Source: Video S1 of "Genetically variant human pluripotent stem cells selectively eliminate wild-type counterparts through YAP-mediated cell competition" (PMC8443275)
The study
The authors mix genetically normal human pluripotent stem cells with sublines that acquired chromosome changes in culture, and ask whether the two kinds of cell affect each other's growth and survival.

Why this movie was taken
It is the first time-lapse look at a mixed culture. Two sublines of the H7 line share one dish: diploid wild-type cells expressing the histone marker H2B-RFP (red, marks nuclei) and an aneuploid variant expressing GFP (green), with gains of chromosomes 1, 12, 17q and a 20q copy number variant. A greyscale transmitted-light-type image appears to lie beneath the colours. After a title card there is a single square panel with a clock at lower right, reading 71:40:00 at the end (hours first). Culture lasts 3 days; the methods give 10 min intervals with a 10x or 20x objective for similar 72 h imaging, not specifically for this file. No scale bar is visible in the frames supplied.

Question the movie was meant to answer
How does each of the two cell populations behave over three days when they are grown together?

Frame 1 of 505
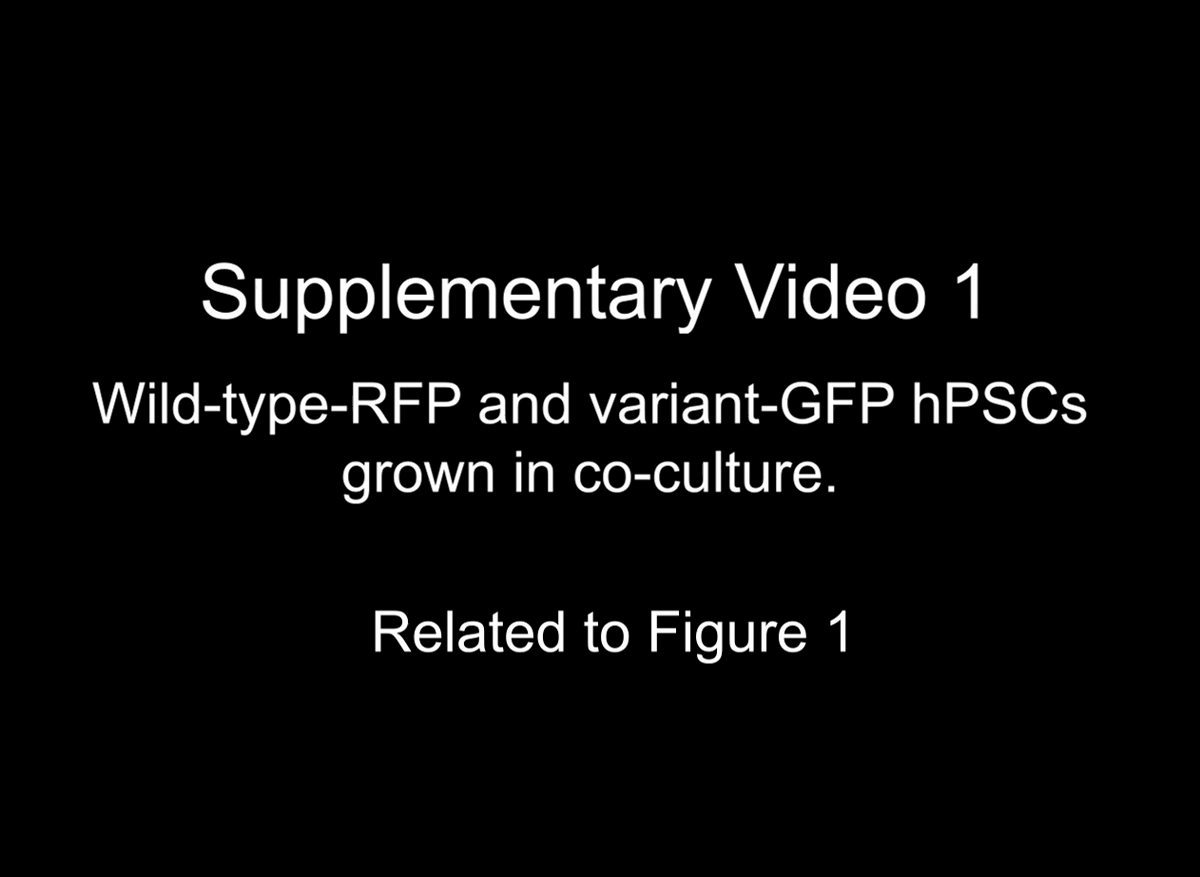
Human pluripotent stem cells grow as tightly packed epithelial colonies, held together by E-cadherin junctions, and they divide roughly once a day while remaining undifferentiated. They are also primed for apoptosis, so stress, DNA damage or crowding readily kills them. Long-term culture therefore selects for cells that divide faster or die less. Gains of 1, 12, 17q and 20q recur in many laboratories; the 20q copy number variant usually includes BCL2L1, whose product BCL-XL blocks mitochondrial apoptosis.

Here diploid H7 cells share a dish with an aneuploid H7 subline carrying all four changes. H2B-RFP binds chromatin in the wild-type cells, so it can report mitosis as well as the condensed, fragmented nuclei of dying cells. GFP marks the variant cells and the area they occupy. The mixture tests whether the variants simply outgrow their neighbours or also alter wild-type survival, division or space, by contact, crowding or secreted factors. Without each line grown alone alongside, this movie can show what each population does but cannot by itself prove that one causes the other's fate.

The culture's state is still unknown: this frame is a title card naming the two populations, with no cells visible, so starting density, ratio and mixing must await the first image.

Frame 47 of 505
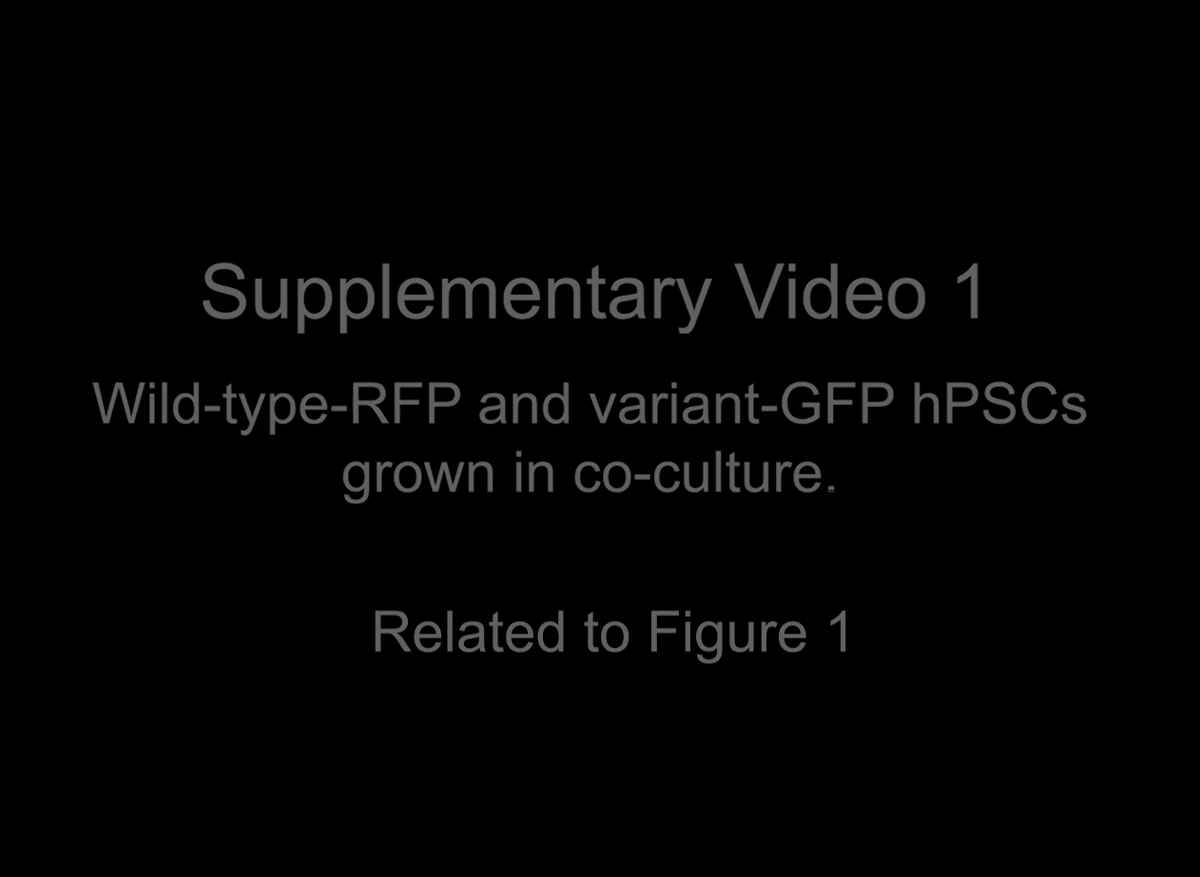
Neither population can be followed yet: the title card is only fading out, so no wild-type nucleus or variant cell has appeared and no culture time can be assigned to these frames. The fade says nothing about the cells, and the starting density, ratio and mixing remain unknown.

When the first image arrives, the most useful baseline will be how many wild-type cells touch variant cells and how much open substrate each has. Human pluripotent stem cells are usually seeded as single cells for such mixtures, and in other work many die soon after dissociation because actomyosin hypercontraction follows the loss of E-cadherin contacts. Any early loss of H2B-RFP nuclei could therefore reflect plating stress, whereas loss that begins later, as the colonies merge and crowd, would fit better with an effect of neighbours, though it would not prove one.

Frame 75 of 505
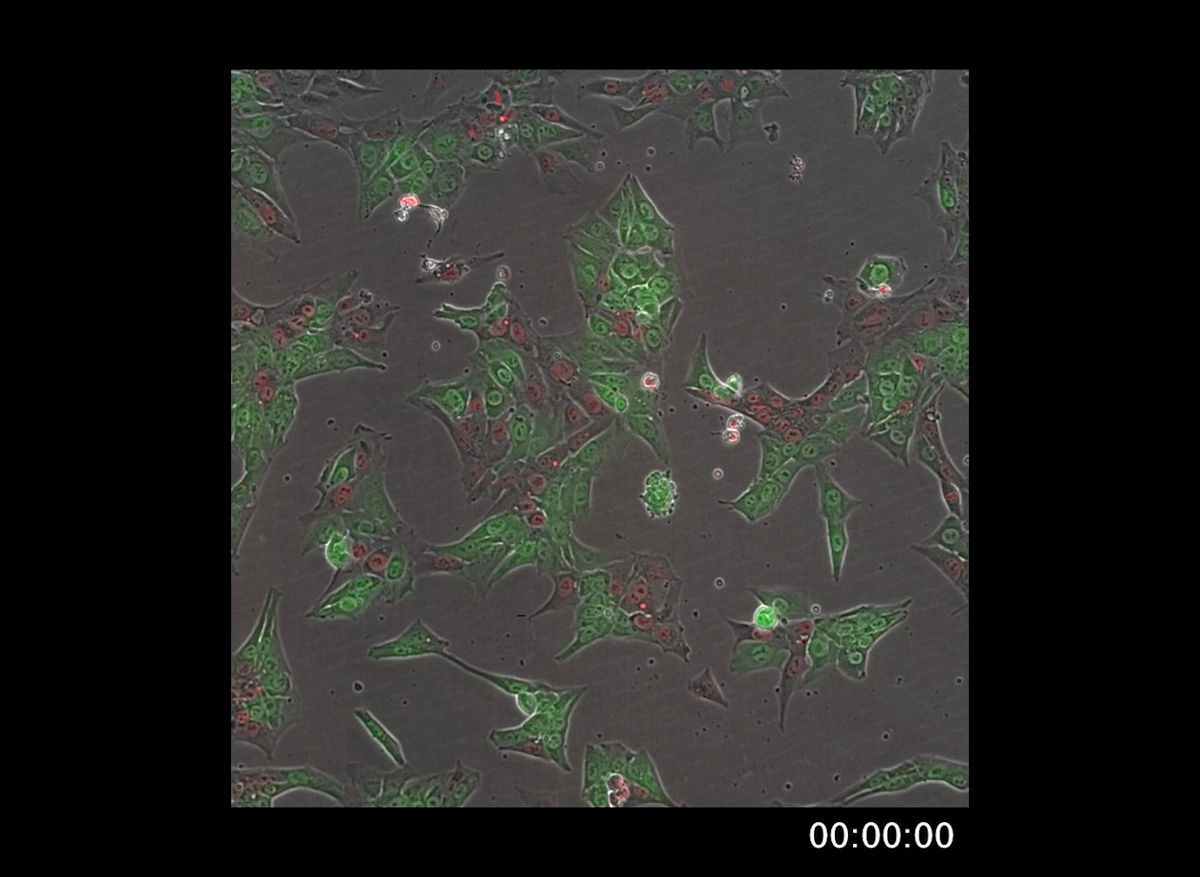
The two populations start intermixed in small, loose islands: most wild-type nuclei already lie against variant cells, so contact between genotypes is built in from time zero, while wide open substrate leaves both room to spread. The clock probably starts at imaging rather than plating, because the cells are attached and flat, with pointed protrusions instead of compact colony edges. That shape often persists after ROCK inhibitor, which suppresses the actomyosin contraction that kills dissociated cells; a published protocol for such mixtures plates them in the ROCK inhibitor Y-27632 (PMC9325404), though its use here is a guess.

Most wild-type nuclei, roughly 110 in the field, are in interphase, with H2B-RFP excluded from dark nucleoli. A few rounded cells carry intense, compact H2B-RFP, and small bright fragments lie beside some nuclei. The ones with fragments or debris are probably dying; an isolated round cell could instead be in mitosis. Variant cells also include rounded ones and a heavily blebbed cell or clump; blebbing can accompany stress, division or respreading, so one image cannot tell which. Variants appear to cover more area, but GFP fills the cell whereas H2B-RFP marks only nuclei, so nuclear counts are the fairer baseline.

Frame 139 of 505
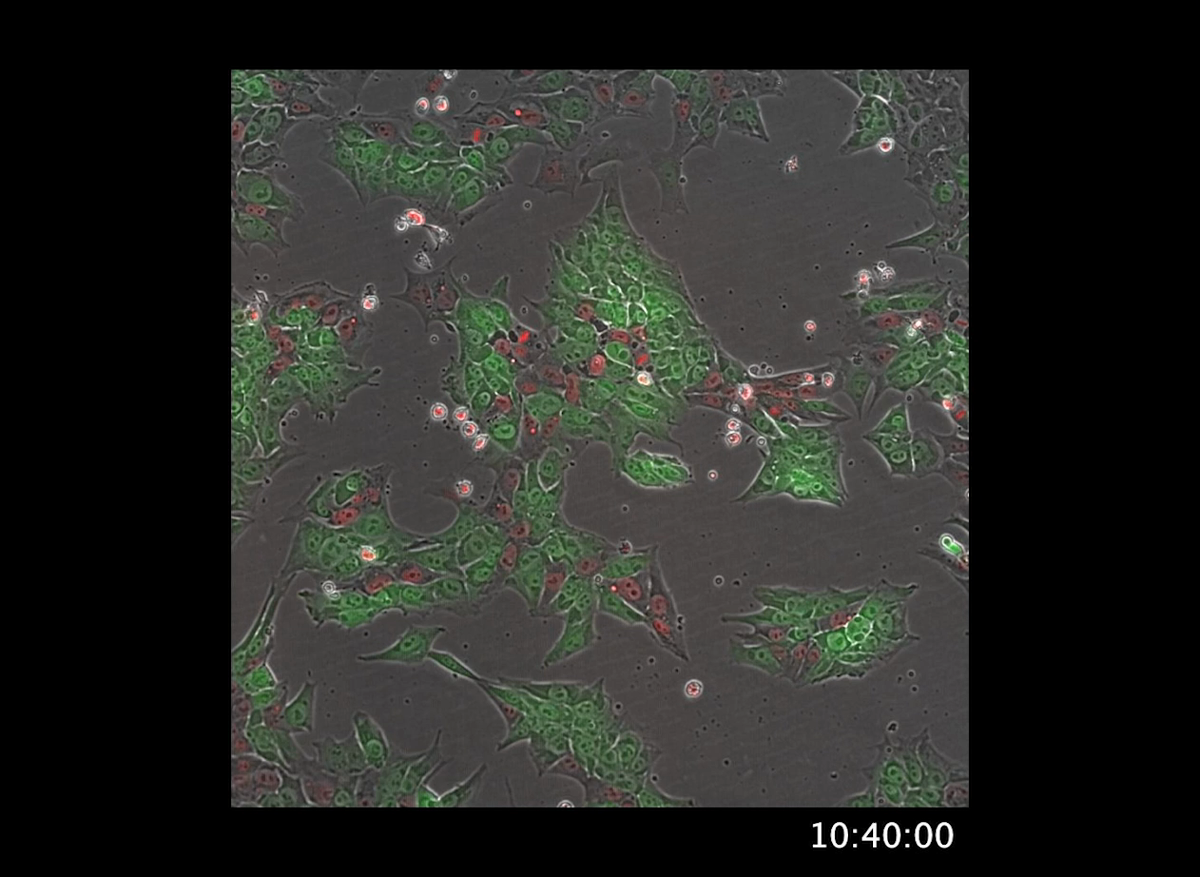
Over these first 10 h 40 min, wild-type cells die repeatedly but also divide, so their number barely changes, while the variants mostly round up, respread and multiply. In the central island, several wild-type cells round and bulge by 1:50, then shrink into a row of bright spheres with condensed H2B-RFP by 3:30. They stay there to 10:40, far longer than a mitosis, so apoptosis is likely. Such corpses linger, so their accumulation overstates the current death rate. Nearby, a wild-type cell condenses its chromatin at 0:20 and two plates are visible at 10:40. Interphase nuclei go from about 110 to 100, as bright bodies rise from about 6 to 20.

Rounded variant cells instead flatten again. A spindly variant at the edge of the neighbouring island rounds from 7:10, becomes lobed by 8:50 and settles back into that island by 10:40, as expected of division. The blebbed variant rounds at 5:20, blebs again, spreads by 8:50 and is a small multicellular patch by 10:40, so it survived and probably divided.

Variant islands also tighten, probably as junctions and contractility strengthen. Wild-type deaths occur beside variants but also within mainly wild-type groups; plating stress, intrinsic fragility or neighbour effects could all contribute.

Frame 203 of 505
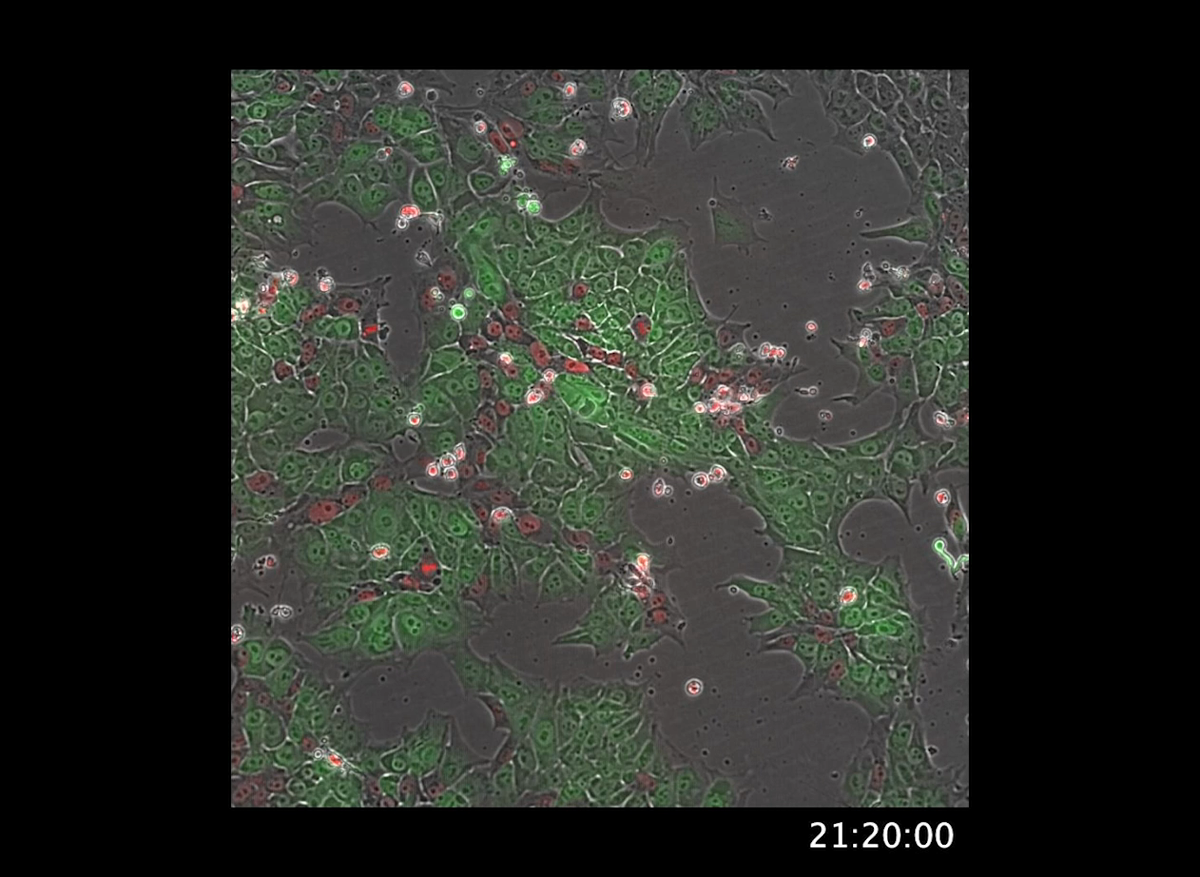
The variants are now spreading and joining into one sheet, while wild-type cells keep dividing but lose much of what they gain to death. The small variant patch below the central island fuses with it by about 12:30, and the variant island beside it is continuous with it by 21:20. As the fronts close, wild-type nuclei in and beside the central island end up in narrow strands between variant cells.

The wild-type group between the two merging variant islands fares worst: bright corpses with condensed H2B-RFP gather there from 14:10 to 21:20. Compression or contact could contribute, but this group was already losing cells while open substrate lay beside it. Deaths this late make plating stress a weaker sole explanation.

Compact bars of H2B-RFP at 21:20 look like metaphase plates, so wild-type cells still cycle. Variants are not immune: some GFP-bright spheres, persisting for hours near the upper islands, are probably dying, but far fewer than the wild-type corpses.

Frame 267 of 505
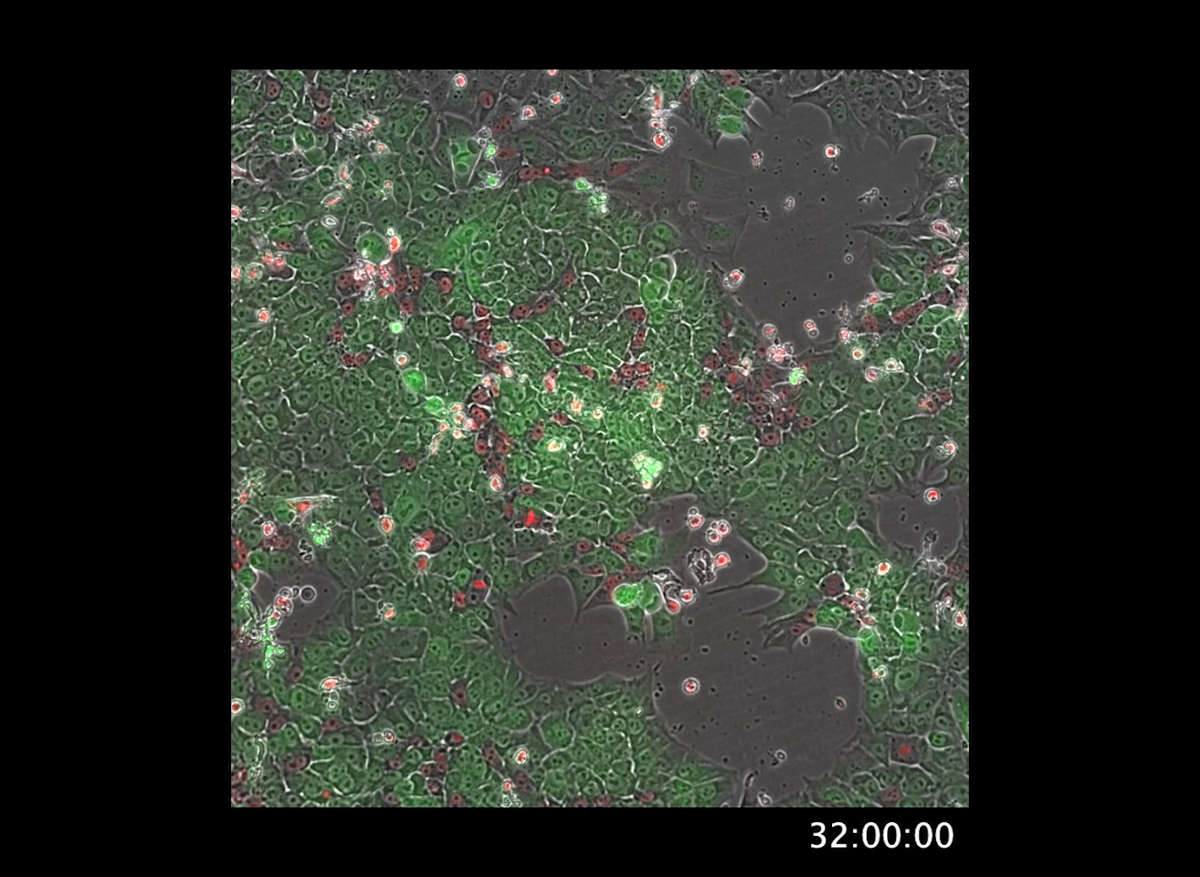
The variants have closed most of the space between their islands and are now packing into a cobblestone sheet, while wild-type cells survive mainly as thin, crowded strands within it. They are losing ground but not numbers: interphase wild-type nuclei rise from about 117 to 139, because division still exceeds death, whereas the area covered by GFP grows by nearly half. The gap left of the central island closes by about 30:10, and the spindly variant cells at that island's lower edge become compact and polygonal. Wild-type nuclei shrink by about a fifth in median area and become closely set, which fits lateral compression, although variant cells pack down too.

Wild-type cells enter mitosis throughout: H2B-RFP plates appear at 24:50, 30:10 and 32:00. Yet bright bodies with condensed H2B-RFP roughly double along the strands, and a cluster forms where the left gap closed. Crowding-induced apoptosis is plausible but unproven. Some corpses overlap GFP, so they may lie on variants or be engulfed by them; this view cannot tell.

The wild-type group between the merged islands still holds a tight patch of interphase nuclei. A variant in the central sheet breaks into bright blebs by 30:10, probably dying.

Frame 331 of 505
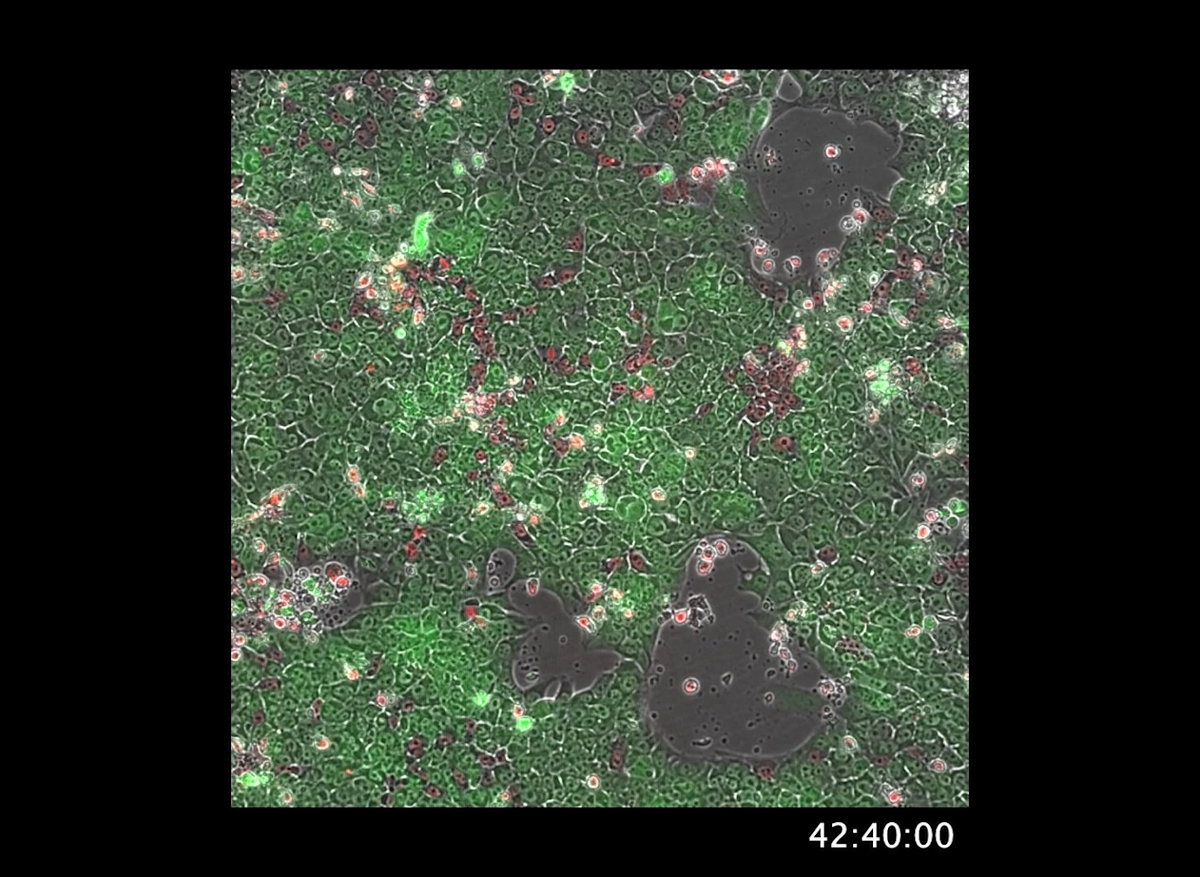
The variants keep filling the remaining space, so wild-type cells lose share although their number still holds up. GFP spreads from just over half to about three-quarters of the field, while interphase wild-type nuclei edge up from about 139 to 150. They look sparser because each nucleus is smaller and corpses keep accumulating, from about 80 to 125 bright bodies. The two lower gaps separate by 40:50. The central wild-type strand is thinner and patchier by 42:40, with corpses clustered midway. A compact H2B-RFP plate lies near its upper end, and a separated pair near the lower gaps at 40:50 looks like late mitosis, so continuing division is offsetting the deaths.

Crowding alone fits the local deaths less well: wild-type nuclei bordering the lower gaps give way to condensed corpses around 37:20, beside open substrate. Advancing cells may have swept some corpses there, however. The compact right-hand wild-type patch persists, with corpses gathering above it.

Variant death is more evident now. A large GFP-bright cell below the central strand fragments between 33:50 and 35:30, and other bubbly clusters appear later. Their survival advantage is therefore relative; BCL-XL, if elevated, does not prevent every death.

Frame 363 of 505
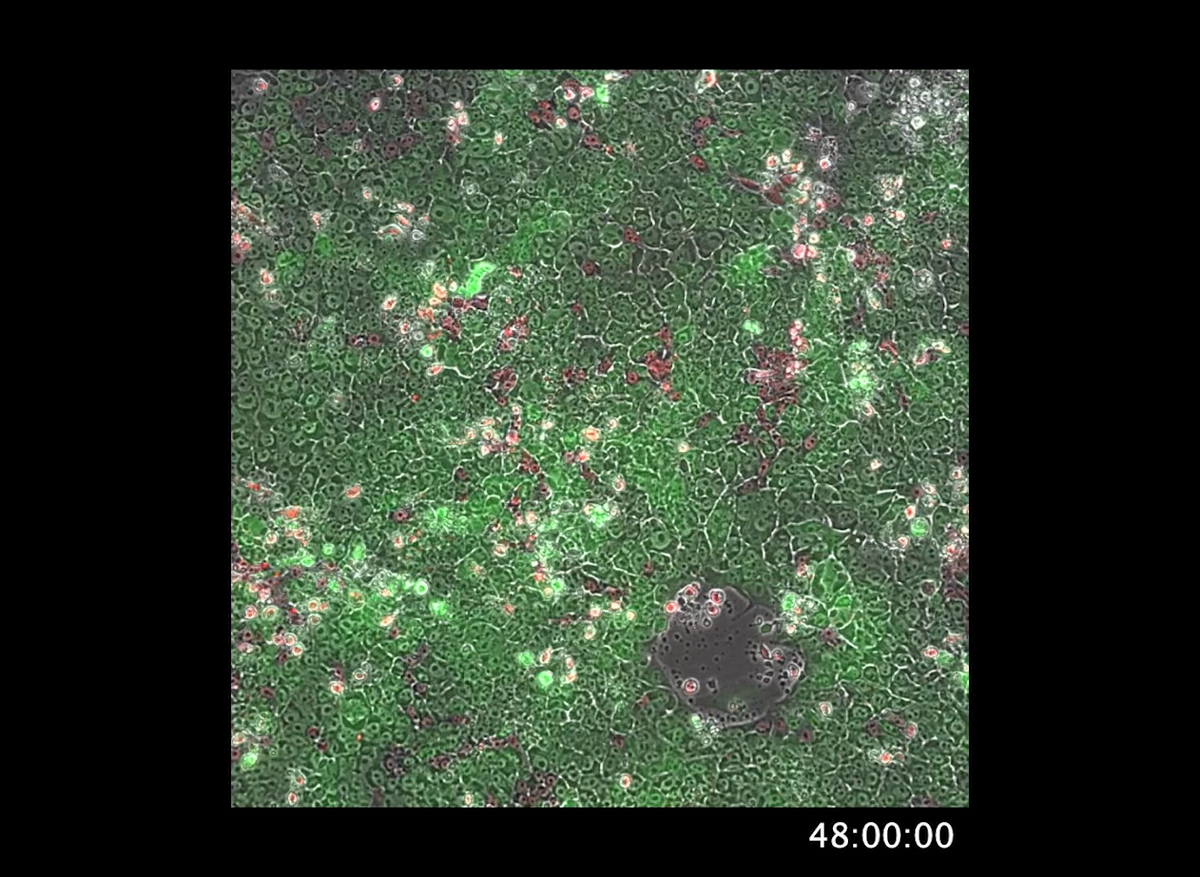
The variant-dominated sheet is now close to confluence, and the wild-type strands within it are breaking into small knots without yet a clear net loss of cells. The left and middle lower gaps close by about 47:10 and the upper right gap is nearly shut by 48:00. The last large gap shrinks and becomes rounder, which suggests tension along its margin, perhaps from an actomyosin cable, as well as crawling and growth.

The central wild-type strand, still a line of nuclei at 44:30, is separate clumps by 48:00, and scattered nuclei to its right draw into a tight cluster. Variants probably squeeze these cells together, though wild-type cells adhering preferentially to each other could contribute. The right-hand patch is narrower but retains interphase nuclei. Across the field these number about 150 throughout, so the wild type has stopped growing rather than collapsed, even as bright bodies with condensed H2B-RFP rise to a similar number.

Corpses collect where the gaps close, supporting the earlier caution that their position need not mark where they died. GFP-bright spheres and bubbly clusters also multiply in the lower left, so some variants are probably dying as the whole culture crowds.

